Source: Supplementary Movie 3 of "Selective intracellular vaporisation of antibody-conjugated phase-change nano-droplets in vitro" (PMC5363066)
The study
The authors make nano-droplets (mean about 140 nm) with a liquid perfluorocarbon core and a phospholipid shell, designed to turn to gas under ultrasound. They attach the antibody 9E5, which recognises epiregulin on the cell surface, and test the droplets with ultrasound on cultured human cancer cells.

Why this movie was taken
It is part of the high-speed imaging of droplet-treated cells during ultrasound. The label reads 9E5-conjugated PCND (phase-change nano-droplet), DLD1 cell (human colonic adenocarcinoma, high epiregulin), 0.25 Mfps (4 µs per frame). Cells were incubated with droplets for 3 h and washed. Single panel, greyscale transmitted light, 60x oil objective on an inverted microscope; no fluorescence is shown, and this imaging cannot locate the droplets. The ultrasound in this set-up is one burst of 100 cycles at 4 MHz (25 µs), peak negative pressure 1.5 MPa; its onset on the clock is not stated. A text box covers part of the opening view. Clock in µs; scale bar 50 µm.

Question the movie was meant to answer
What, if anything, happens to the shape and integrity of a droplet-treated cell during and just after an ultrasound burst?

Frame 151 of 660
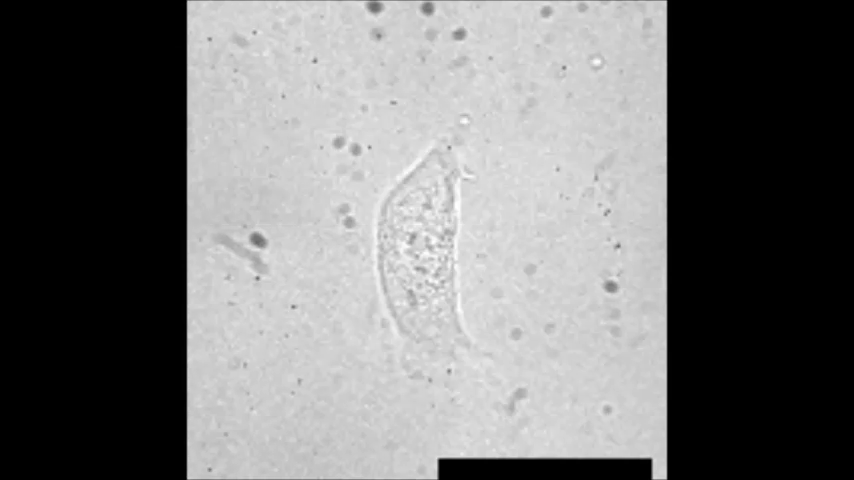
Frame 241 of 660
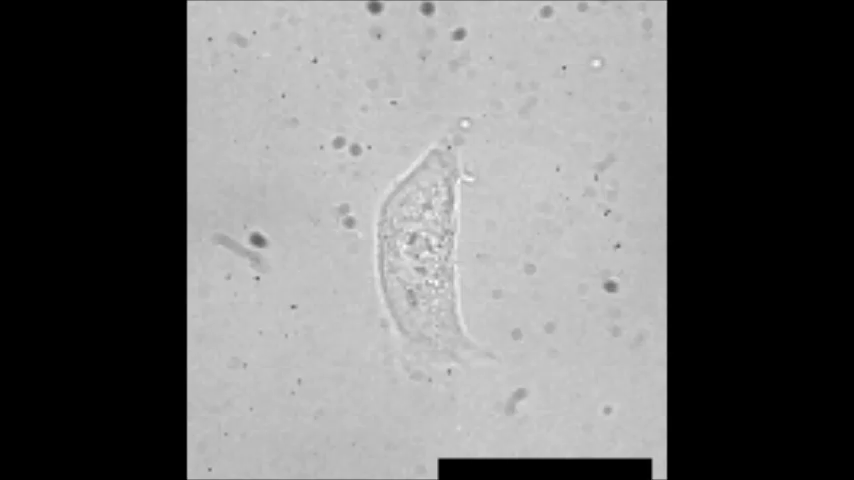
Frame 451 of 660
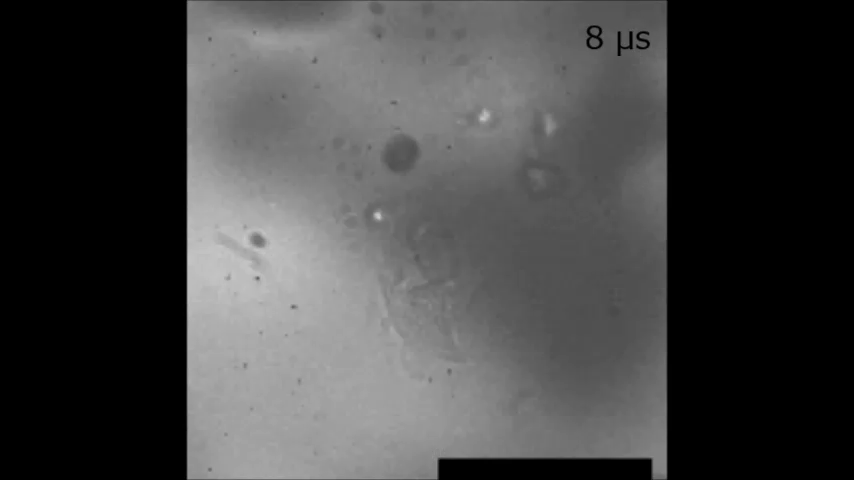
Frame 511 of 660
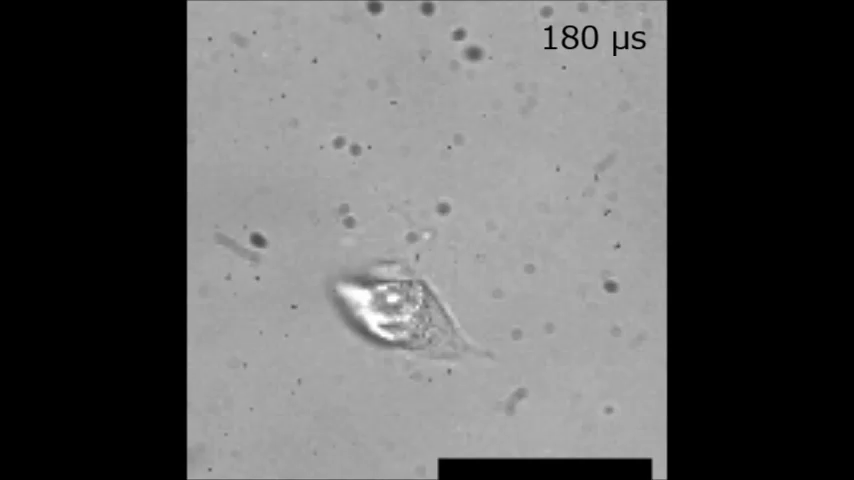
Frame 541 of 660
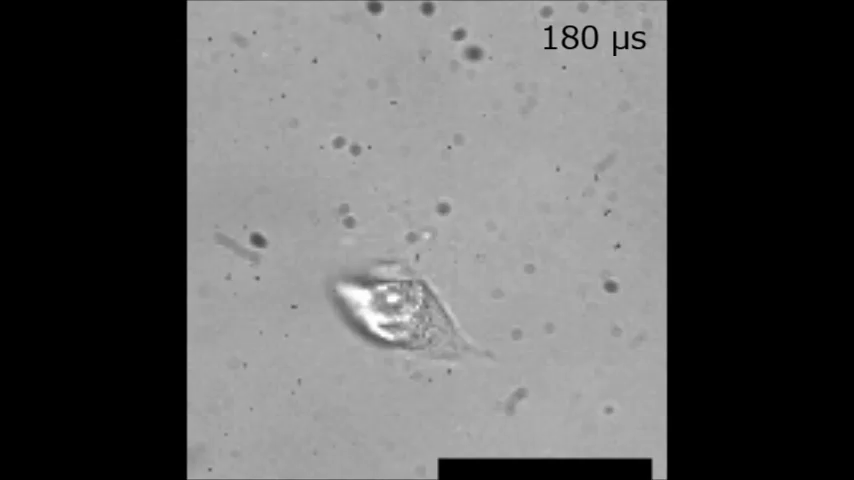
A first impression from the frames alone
The large displacement of the cell probably comes after the violent bubble phase. Seen: at 4 and 8 µs the surviving margin and skirt lie near their old positions although gas already crowds the cell. At 16 µs only faint texture over the old site is visible under shadow. At 180 µs the cell is folded and heaped about 12 µm outside its old curved margin. Inference: first gas expansion weakened or detached one end, and late collapse, flow or elastic recoil of the tensed cytoskeleton then moved the body. If so, the final shape is set partly by what happens as gas disappears, not by initial vaporisation. Myosin contraction is too slow. Shadows at 16 µs and the clock jump limit confidence.

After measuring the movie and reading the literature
One blasted cell's final fold comes late
In the one cell filmed here, gas tears up the upper part within 4-8 millionths of a second while the lower edge and foot stay put, and the sideways fold seen at 180 millionths of a second was not yet there at 8, and was not found at 16, so it formed in an unfilmed gap whose driving force is untested.

What comes first is what could not be tested. Nothing is shown between 16 and 180 µs, so the cause of the final fold is open. There are two treated cells with high-speed film, and a large late fold appears in one of the two.

In this movie only four exposures follow the appearance of gas: 4, 8, 16 and 180 µs, each held for many frames. At 4 and 8 µs gas covers the upper cell and shadows fall on the right, yet the lower left margin and foot remain mostly within 3 px (0.7 µm) of their places, well above chance. At 16 µs they are only weakly detected, and half-rim windows are at chance level; an image ghost does not explain the signal. At 180 µs the cell is a bright heap whose left tip lies about 10 µm outside the old edge. Its footprint is under half the original and the foot skirt is still in place.

The heap is not at its final site at 8 µs and was not found there at 16 µs. Painted into those frames at one-fifth contrast, sharp or blurred, it was detected. A body folded over the dark right side, or far out of focus, is not excluded.

Much has nevertheless happened by 8 µs. The mid left margin, right margin and upper interior no longer match, partly because of gas and shadow, and a fold-like line lies near the later upper edge of the heap. Loss of the upper part therefore belongs to the first gas phase; what is late is the sideways fold.

'After the violent bubble phase' goes too far. The burst lasts 25 µs, so 16 µs probably lies within it. Continuing oscillation, collapse flow, recoil and carried momentum cannot be separated.

The other cell (Movie 4) speaks partly against the claim: material is swept beyond the old margin by 3 µs and slows by 10 µs. By 50 µs two of six tracked patches had moved back, one by 3.6 µm; the other four could not be read.

The authors assign the drastic change to the initial stages and infer that burst length matters little. Figure 3 outlines the other cell at 0 and 50 µs only. The nearest known case I opened is a bead on an adherent cell moving out with bubble expansion and back after collapse (PMC8058710). What is left as new is one late fold in one cell, and the authors' unshown frames would probably settle its timing.

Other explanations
1. Continuing ultrasound with bubble oscillation or translation (about 16-30 µs) drives stage 2: about 40% given a stage 2. For: 25 µs burst, gas still present at 16 µs. Against: no direct evidence; unfilmed.
2. Collapse flow or elastic recoil after gas loss drives it: about 45% given a stage 2. For: partial reversal in Movie 4 between 10 and 50 µs, in 2 of 6 tracked patches; bead return after bubble collapse in PMC8058710. Against: 4 of 6 patches were unreadable over that interval; shadow and focus change.
3. Body already displaced by 8-16 µs but unseen: about 20%. For: upper body cannot be traced after 4 µs; dark right side; poor 16 µs frame. Against: a heap at its final site would be seen at 20% contrast, sharp or blurred; lower rim still at its place. A body folded elsewhere, for example over the dark right side or well above focus, is not excluded.
4. Initial vaporisation sets everything, as the authors say: about 15% for final shape, higher for rupture. For: Movie 4's early sweep; the 8 µs fold line. Against: heap absent and rim in place at 8 µs. A weaker form, in which momentum from the first stage carries the body later, is not excluded.
5. Drift, splice or different field: below 2%. Fixed debris and specks return to 0-1 px at 180 µs, r 0.93-0.99.

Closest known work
PMC5363066 (source, opened): same cells and movies; rupture and gross shape change assigned to initial vaporisation; timing of displacement not analysed.
PMC8058710 (nearest, opened by passages): single laser bubble beside adherent HEK293T cells at 2 Mfps; an attached bead moves away during expansion and back following collapse, over about 22 µs. Same: microsecond displacement with return tied to bubble collapse. Differs: external bubble, small reversible motion. Left as new: only the late fold of a torn, still anchored cell after droplet vaporisation, in one cell.
PMC10565720 (opened by passages): high-speed cell strain during microbubble oscillation; no late folding in the passages returned.
PMC5260003 (abstract opening only): droplet vaporisation and sonoporation of suspended cells.
PMC13196540, PMC9730221 (abstract openings only): simulations of bubble-driven cell deformation.
The search covers open papers only; searches for laser-bubble lysis and jetting of adherent cells returned little that was relevant.

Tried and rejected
Frame differences to find real exposures: nine steps, the rest held stills. Interior matching in the upper cell: no reliable matches after 4 µs. The 25 px debris shift at 16 µs coincides with faint secondary images present at 0 µs and is not counted as motion. Foot amplitude was inflated by fixed specks and redone. Upper left rim amplitude 0.29 at 8 µs exceeds its null p99 of 0.20, against the claim that this rim is lost; a bright spot lies in that window and a window excluding most of it was not tested, so survival of that short piece is left open. Image lag or codec ghost as the source of the 16 µs rim: not supported. Heap blurred out of focus at its final site: not found. Round neighbour in Movie 4 as a stationary control: rejected, its edge moves 64 to 56 to 63 px.

